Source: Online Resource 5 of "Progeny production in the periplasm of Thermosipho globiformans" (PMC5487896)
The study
T. globiformans is a rod-shaped, Gram-negative, anaerobic thermophile whose rods can turn into spheroids early in growth. In a spheroid, one or more cells (each bounded by a cytoplasmic membrane) lie inside a shared outer membrane; the space between is the periplasm. The authors follow how spheroids form and develop, using high-temperature microscopy, phase contrast, epifluorescence and electron microscopy.

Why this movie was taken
To look inside a spheroid from a 6 h batch culture (strain MN14, grown at 68 °C), as a companion to the high-temperature films. The sample was stained with the Live/Dead BacLight kit, which stains nucleic acids; by the kit's usual convention green means live, but colours in this study were added artificially. It is a single view: the first frame looks like phase contrast (grey) and the last is green fluorescence on black. Scale bar 10 µm, seen in the grey frame. Frame interval and duration are not stated.

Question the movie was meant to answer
What can be seen inside the spheroid, which of it is stained for nucleic acid, and how does it behave over time?

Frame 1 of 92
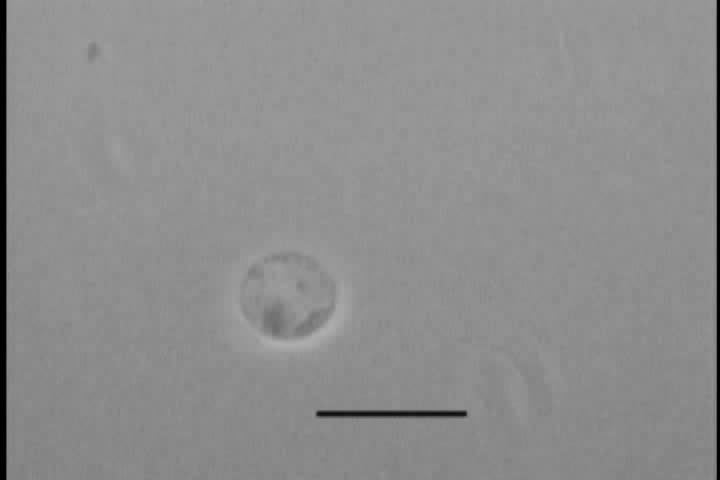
The spheroid is a large, rounded envelope about 6 µm across that appears mostly dilute inside, with dense material gathered mainly at one side. In *Thermosipho* and its relatives the outer membrane, or "toga", fits loosely and balloons away from the cytoplasmic membrane. A spheroid probably takes this further: the outer membrane expands faster than the cells it encloses, leaving a swollen periplasm around them.

Phase contrast reports density here. Two phase-dark bodies, one compact and one a crescent following the envelope's curve, are probably protein- and nucleic-acid-rich cytoplasm, either as separate cells or as parts of one bent cell. The pale remainder, close in density to the medium, fits periplasm. Small dark granules, one near the middle and another near the rim, could be tiny cells, cytoplasmic fragments or aggregates; density alone cannot separate these.

The stain should help. In the standard kit, SYTO 9 enters all cells, while propidium iodide enters those with damaged membranes, so fluorescence can show which bodies hold DNA or RNA. Motion will test whether the granules float free in fluid or are anchored. For now the outline is smooth and continuous, so the spheroid appears intact, with no visible rupture; a single frame says nothing yet about movement.

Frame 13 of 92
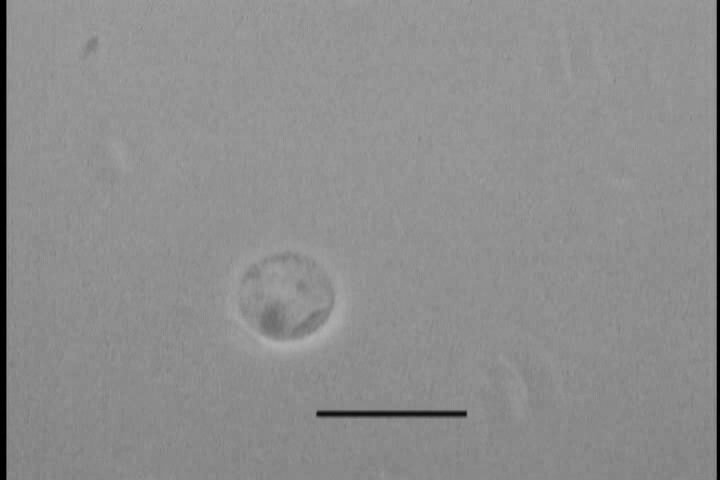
The spheroid keeps its overall arrangement while one small body inside it is already restless. The compact dense body, the crescent and the rim granule keep their places against the envelope. The granule near the middle instead slips about 0.3 µm away from the dense side's compact body, toward the nearer envelope, around frames 9–10, then returns, so it ends almost where it began. An excursion of that size is well beyond the jitter of the rim granule, so the central granule is probably loose in fluid periplasm or on a slack tether, while the rim granule looks held, perhaps by attachment to a membrane. Roughly 18 µm away in the medium, a small free particle turns and drifts by a little under half a micrometre, so the interval is long enough for thermal movement to show.

The crescent has a sharp inner edge, as a membrane-bounded cell pressed against the outer membrane would, while the compact body is blurrier and probably lies at another depth. The opposite rim looks beaded, suggesting more small dense material along the envelope. The outline neither swells nor breaks, so there is no sign of growth or lysis.

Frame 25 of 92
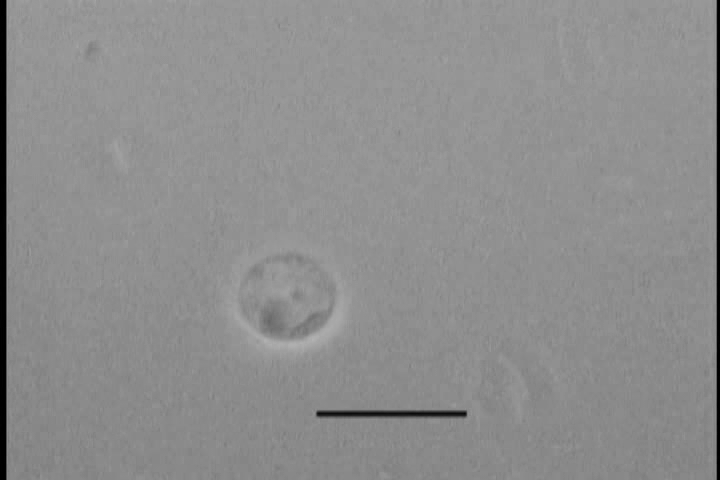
The granule near the middle makes a longer trip, as a small body free to move in the periplasm would. It travels about 0.7 µm, first obliquely toward the compact body and then further toward the dense side; most of the path falls in the first half of the interval and the rest is slower. The envelope stays in place, so the spheroid did not drift or roll to carry it, and the rim granule does not move with it. Diffusion in a fluid periplasm would explain this, as would a loose tether; a single short path cannot separate random from directed motion.

A second small dark body shows briefly near the envelope between the rim granule and the compact body, clearest at frames 15–19, then is gone by frame 20. It probably drifted through the focal plane, so the spheroid holds at least one more mobile or out-of-focus granule than a single frame reveals.

The larger bodies remain where they were. The crescent keeps a slightly stepped inner edge throughout, with no lasting change of shape, and the compact body does not measurably broaden. The envelope keeps its size and smooth outline, so only the small contents are rearranging inside an apparently intact outer membrane.

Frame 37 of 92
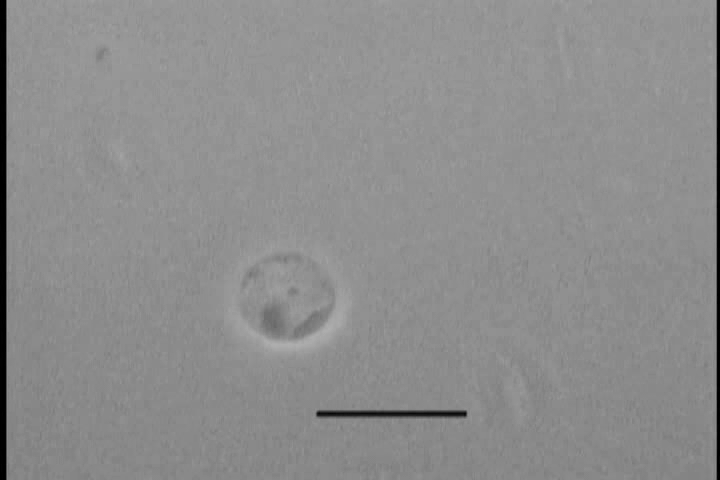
The small body near the middle behaves like something jostled by thermal motion in fluid periplasm. It first shifts sideways, away from the crescent, by roughly 0.4 µm, then moves slightly back from the dense side and finally turns partly toward the crescent, ending about 0.4 µm from where it began. It also fades for a frame or two near frame 30 before sharpening again, perhaps a brief change of depth. This reversal of its earlier approach to the dense side argues against steady transport or attraction toward the large bodies, though a loose tether would still permit such wandering. The free particle in the medium is displaced further overall, about 0.7 µm, but the inner body's frame-to-frame steps are at least as long, roughly 0.14 against 0.12 µm. Nothing therefore shows that the periplasm holds it back, although particle size also affects diffusion.

The crescent, the compact body, the rim granule and the envelope hold their places and shapes, as larger or anchored structures would, and the outer membrane shows no swelling or rupture.

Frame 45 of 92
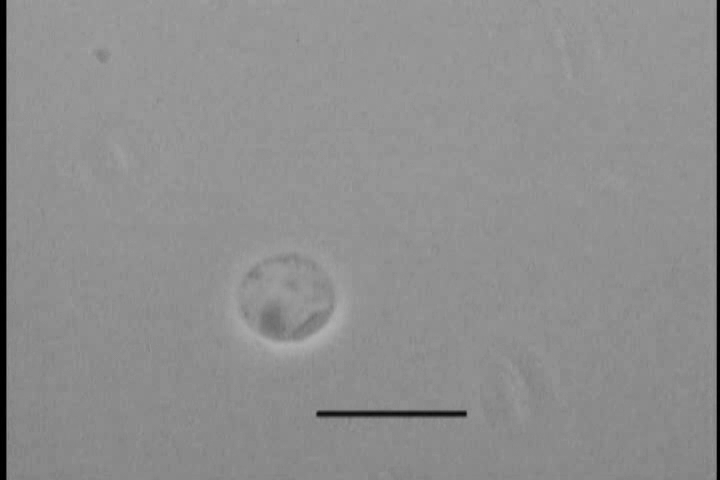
The small body near the middle keeps wandering through the periplasm, now apparently in depth as well. It first edges about 0.2 µm toward the dense side, then reverses and travels roughly 0.7 µm away from it, mostly in the second half of the interval. As it goes it turns fainter and broader while the crescent's edge and the envelope stay about as sharp, so the body has probably left the focal plane rather than the focus having shifted. Repeated reversals fit Brownian motion in fluid, though a long, slack tether could still allow them.

The free particle outside turns but is displaced very little, so again nothing suggests that the inner body is the more restrained of the two. The compact body and crescent hold their places, as larger cells or cells lodged against the outer membrane would. The envelope keeps its size and shows no rupture.

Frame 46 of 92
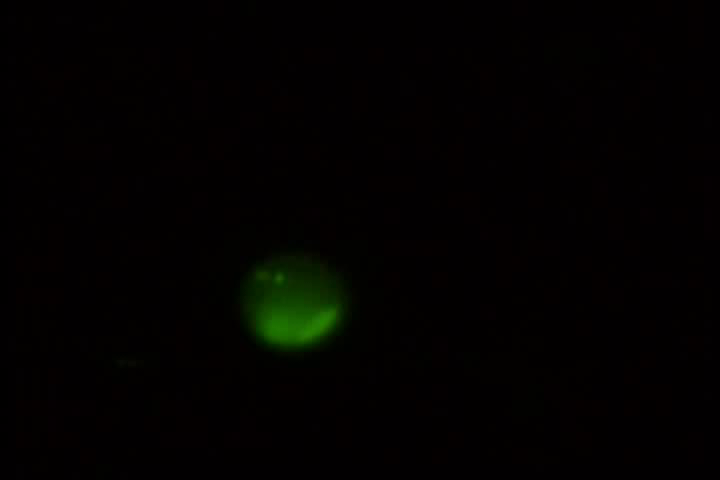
The spheroid's dense bodies prove to be rich in nucleic acid, as cells should be. The view switches to fluorescence here, so the sudden change is not a response of the spheroid. The stain is strongest where the compact body and crescent lie, supporting the earlier reading of both as cytoplasm. Signal also bridges the pale gap between them, dipping there by less than a tenth; they could be neighbours blurred together by out-of-focus light, one bent cell, or one dish-shaped cell lining that side, a form the study's companion film names in another spheroid.

Two small spots on the opposite side are stained too. Once the small offset between the two views is allowed for, the dimmer one matches the rim granule. The brighter lies further inside, about 1.4 µm within the envelope and about 1.3 µm from the wandering body's last position. No dark granule occupied its place in the last phase-contrast frames, and no stained spot marks the place the wandering body left, so the simplest reading is one body that moved during the switch; a different body coming into focus is not excluded. They could be tiny cells or DNA- or RNA-containing fragments.

A weak glow fills the rest of the envelope, fading away from the cells, probably mostly out-of-focus light, though nucleic acid leaked into the periplasm is possible. Without a propidium iodide signal to compare, viability remains unproven.

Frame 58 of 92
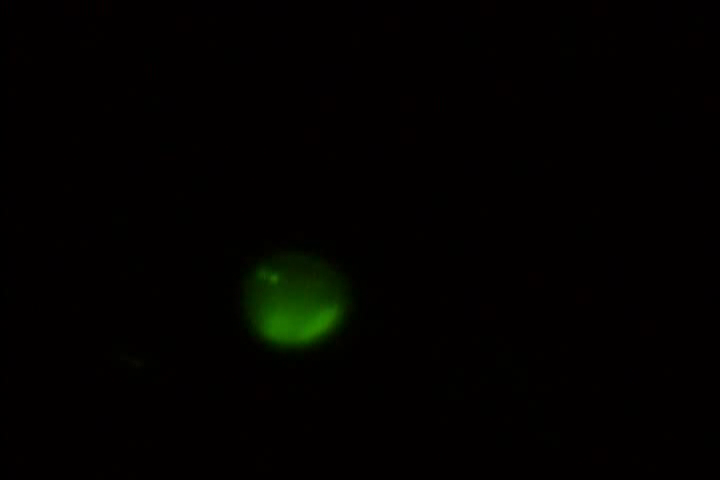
A small nucleic-acid-bearing body is moving inside the spheroid, so at least some of the stained material outside the large cells is mobile in the periplasm. The brighter spot first edges about 0.3 µm away from its dimmer neighbour near the rim, then reverses and moves roughly 0.6 µm back toward it. The two end about 0.8 µm apart, still distinct, so there is no sign of fusion. This back-and-forth resembles the wandering of the phase-dark body, and its frame-to-frame steps, roughly 0.15 µm, are of the same size, which makes it more likely that they are the same object, though the switch in view leaves that unproven. Brownian motion is the simplest cause; a slack tether remains possible.

The dimmer spot barely moves, perhaps because it is attached to or confined against the outer membrane. The two large stained regions also keep their places, with the faint dip in signal between them persisting, which mildly favours separate cells over one bent cell. Their staining stays steady, and the envelope shows no rupture.

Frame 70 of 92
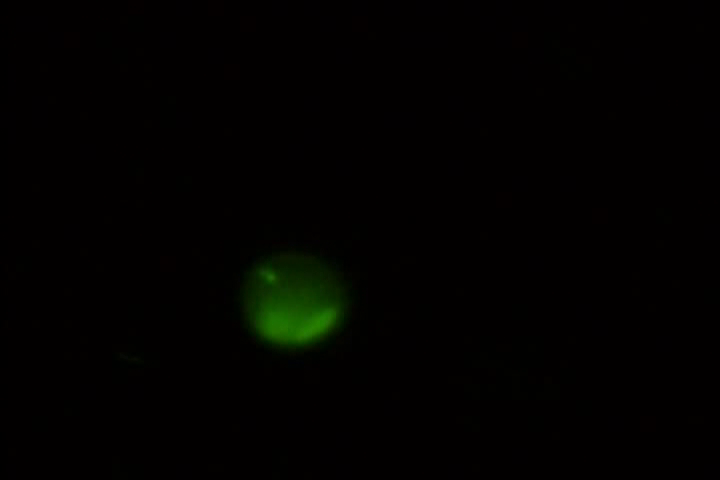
The mobile nucleic-acid-bearing body drifts up to its neighbour near the rim and lingers there, without merging. The brighter spot moves roughly 0.3 µm toward the dimmer one, mostly in the first half of the interval, then hovers. The pair is closest at frames 67–68, about 0.45 µm apart, and stands at about 0.6 µm by the end. The dimmer spot shifts only slightly, and the line joining the two turns somewhat. The closest spacing is near the optical limit, so contact or overlap at different depths cannot be told apart, and fusion is not shown.

Brownian motion still explains this. The smaller excursions now probably reflect hindered diffusion beside the outer membrane, or a weak attachment to it or to the neighbour. A few small steps cannot decide among these.

The two large stained regions keep their places, and the dip between them persists, still mildly favouring separate cells. The periplasmic glow has not visibly increased, so there is no sign of the cells releasing nucleic acid, and the spheroid keeps its size.

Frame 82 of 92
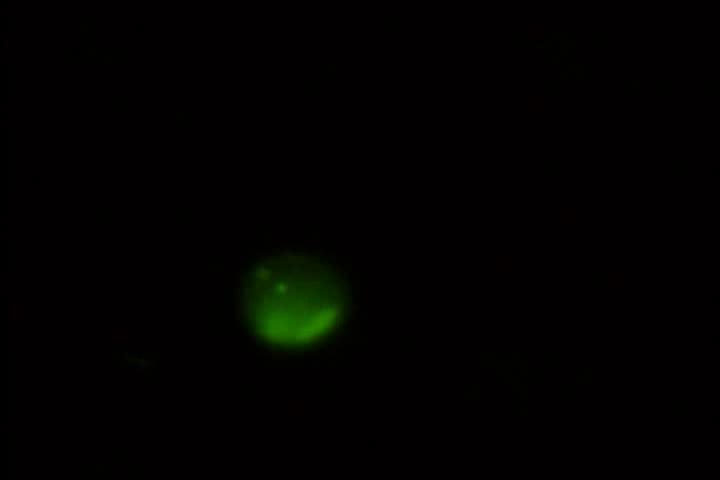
The small nucleic-acid-bearing body separates from its neighbour and moves back into the interior of the spheroid, so the two had not fused. The brighter spot first slips slightly sideways beside the dimmer one, then moves away in uneven steps, the largest near the end. It is displaced about 0.95 µm in all, leaving the pair roughly 1.6 µm apart. This weakens my earlier suggestion that it was attached to the rim or its neighbour; at most it had a brief, weak contact or a slack tether. Approach followed by retreat fits Brownian motion in fluid periplasm, with no need for directed transport toward the large cells.

The dimmer spot stays near the rim and stands out about as strongly as it did when fluorescence first appeared; it only looked brighter while its neighbour's light overlapped it. It still behaves like something attached to or confined against the outer membrane.

The two large stained regions and the dip between them do not change, and the envelope keeps its size, so only the small material is visibly rearranging.

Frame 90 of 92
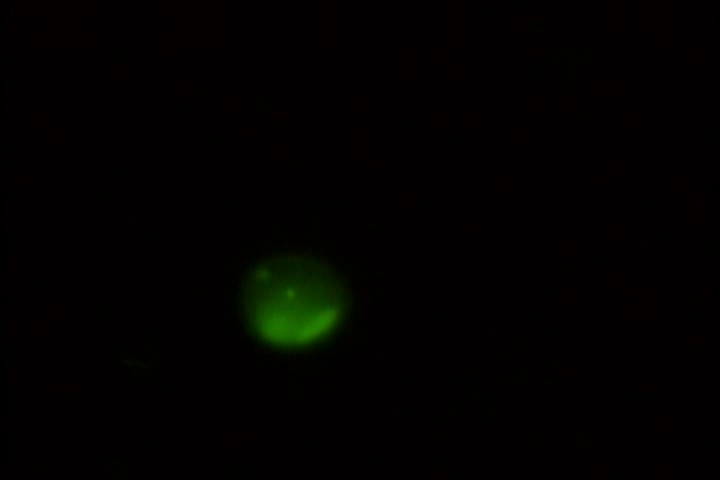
The small nucleic-acid-bearing body keeps moving away from the rim and now lies near the middle of the spheroid, so it can cross much of the periplasm. It travels roughly 0.7 µm further inward, ending about 2.2 µm from its dimmer neighbour and 0.4 µm from the spheroid's centre. That brings it within about 0.35 µm of the route of the phase-dark body, which modestly strengthens the idea that they are the same object. It also dims by about a fifth while the large cells stay steady, perhaps a change of depth.

The inward run began near frame 75 and covers about 1.6 µm in all. Its own steps, shuffled and randomly reversed, would rarely give so long a straight run (less than 1 time in 100). Brownian motion remains plausible, since earlier reversals show wandering and this is a single path, but slow flow inside the periplasm or a pull by a tether cannot be dismissed. The still rim spot rules out rotation of the whole spheroid as the cause.

The dimmer spot keeps its place, consistent with confinement or attachment at the outer membrane. The two large stained regions stay put, still separated by a faint dip, perhaps as separate cells lodged against the envelope. The steady periplasmic glow and unchanged outline give no sign of lysis. Whether the mobile body is a tiny cell or a DNA- or RNA-containing fragment remains open.

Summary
The spheroid is a loose outer membrane, about 6 µm across, enclosing a few dense bodies in a swollen, apparently fluid periplasm. In phase contrast (frames 1–45), a compact body and a crescent stay against one side of the envelope without changing shape. A small body near the middle wanders: it makes a brief excursion near frames 9–10, moves toward the dense side by frame 25, turns back by frame 37, then retreats and blurs by frame 45. A second granule appears briefly near the rim (frames 15–19). Fluorescence (from frame 46) shows nucleic acid in both large regions, which are probably cytoplasm, and in two small spots on the opposite side. The brighter spot moves freely, comes within about 0.45 µm of its rim neighbour at frames 67–68, then leaves and reaches the middle by frame 90. The neighbour stays at the rim. Repeated reversals and the lack of fusion fit Brownian motion, but the final inward run, about 1.6 µm from frame 75, is straighter than chance would usually give, so flow or a slack tether is not excluded. The envelope neither swells nor ruptures, and the large regions stay put. Frame numbers are the only clock.

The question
The movie answers partly. Two large bodies, smaller granules and pale periplasm lie inside the spheroid (frames 1–45). The large bodies and two small spots stain for nucleic acid (frame 46 onward). The large bodies and the rim spot are essentially stationary; the rim spot matches a granule already held there in phase contrast. The other spot moves through the periplasm (frames 46–90). It is probably the wandering phase-dark body: the two take steps of the same size, about 0.13 µm per frame, and neither view shows a second body where the other view's body lay. The views are not simultaneous, so this is not proven. The movie does not show whether the small bodies are membrane-bounded cells, or whether the large regions are two cells, one bent cell or one dish-shaped cell. Viability is unproven without a propidium iodide channel, and the unstated timing prevents measuring diffusion.

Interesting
1. The mobile nucleic-acid-bearing body could be a tiny cell released into the periplasm, or a DNA- or RNA-containing fragment of a damaged cell. The study's companion films label small bodies moving in other spheroids' periplasm as "progenies", which favours the first reading without proving it here. Its staining and mobility are fairly certain; its identity is a guess. A membrane dye, DNase and RNase controls, serial-section electron microscopy and long films at 68 °C would test this.

2. The rim spot stays while its neighbour roams, so it may be attached to the outer membrane or trapped in a fold. Other phase-dark beads along that rim (frame 25) have no obvious stained counterparts and might be protein or membrane. Confidence is moderate for confinement and low for composition. Timed tracking, simultaneous phase and fluorescence, and electron tomography would help.

3. The large cells remain lodged on one side, suggesting residual outer membrane–cell attachments, although size alone would make them slow. In the relative *Thermotoga maritima*, the protein OmpA1 probably ties the toga to peptidoglycan or a similar layer at about 50 nm spacing, except where the toga balloons away (PMC3387000), so surviving anchors are a candidate. Confidence is low to moderate. Rotating or gently deforming spheroids, and electron microscopy of the contact zone, could separate attachment from passive settling.

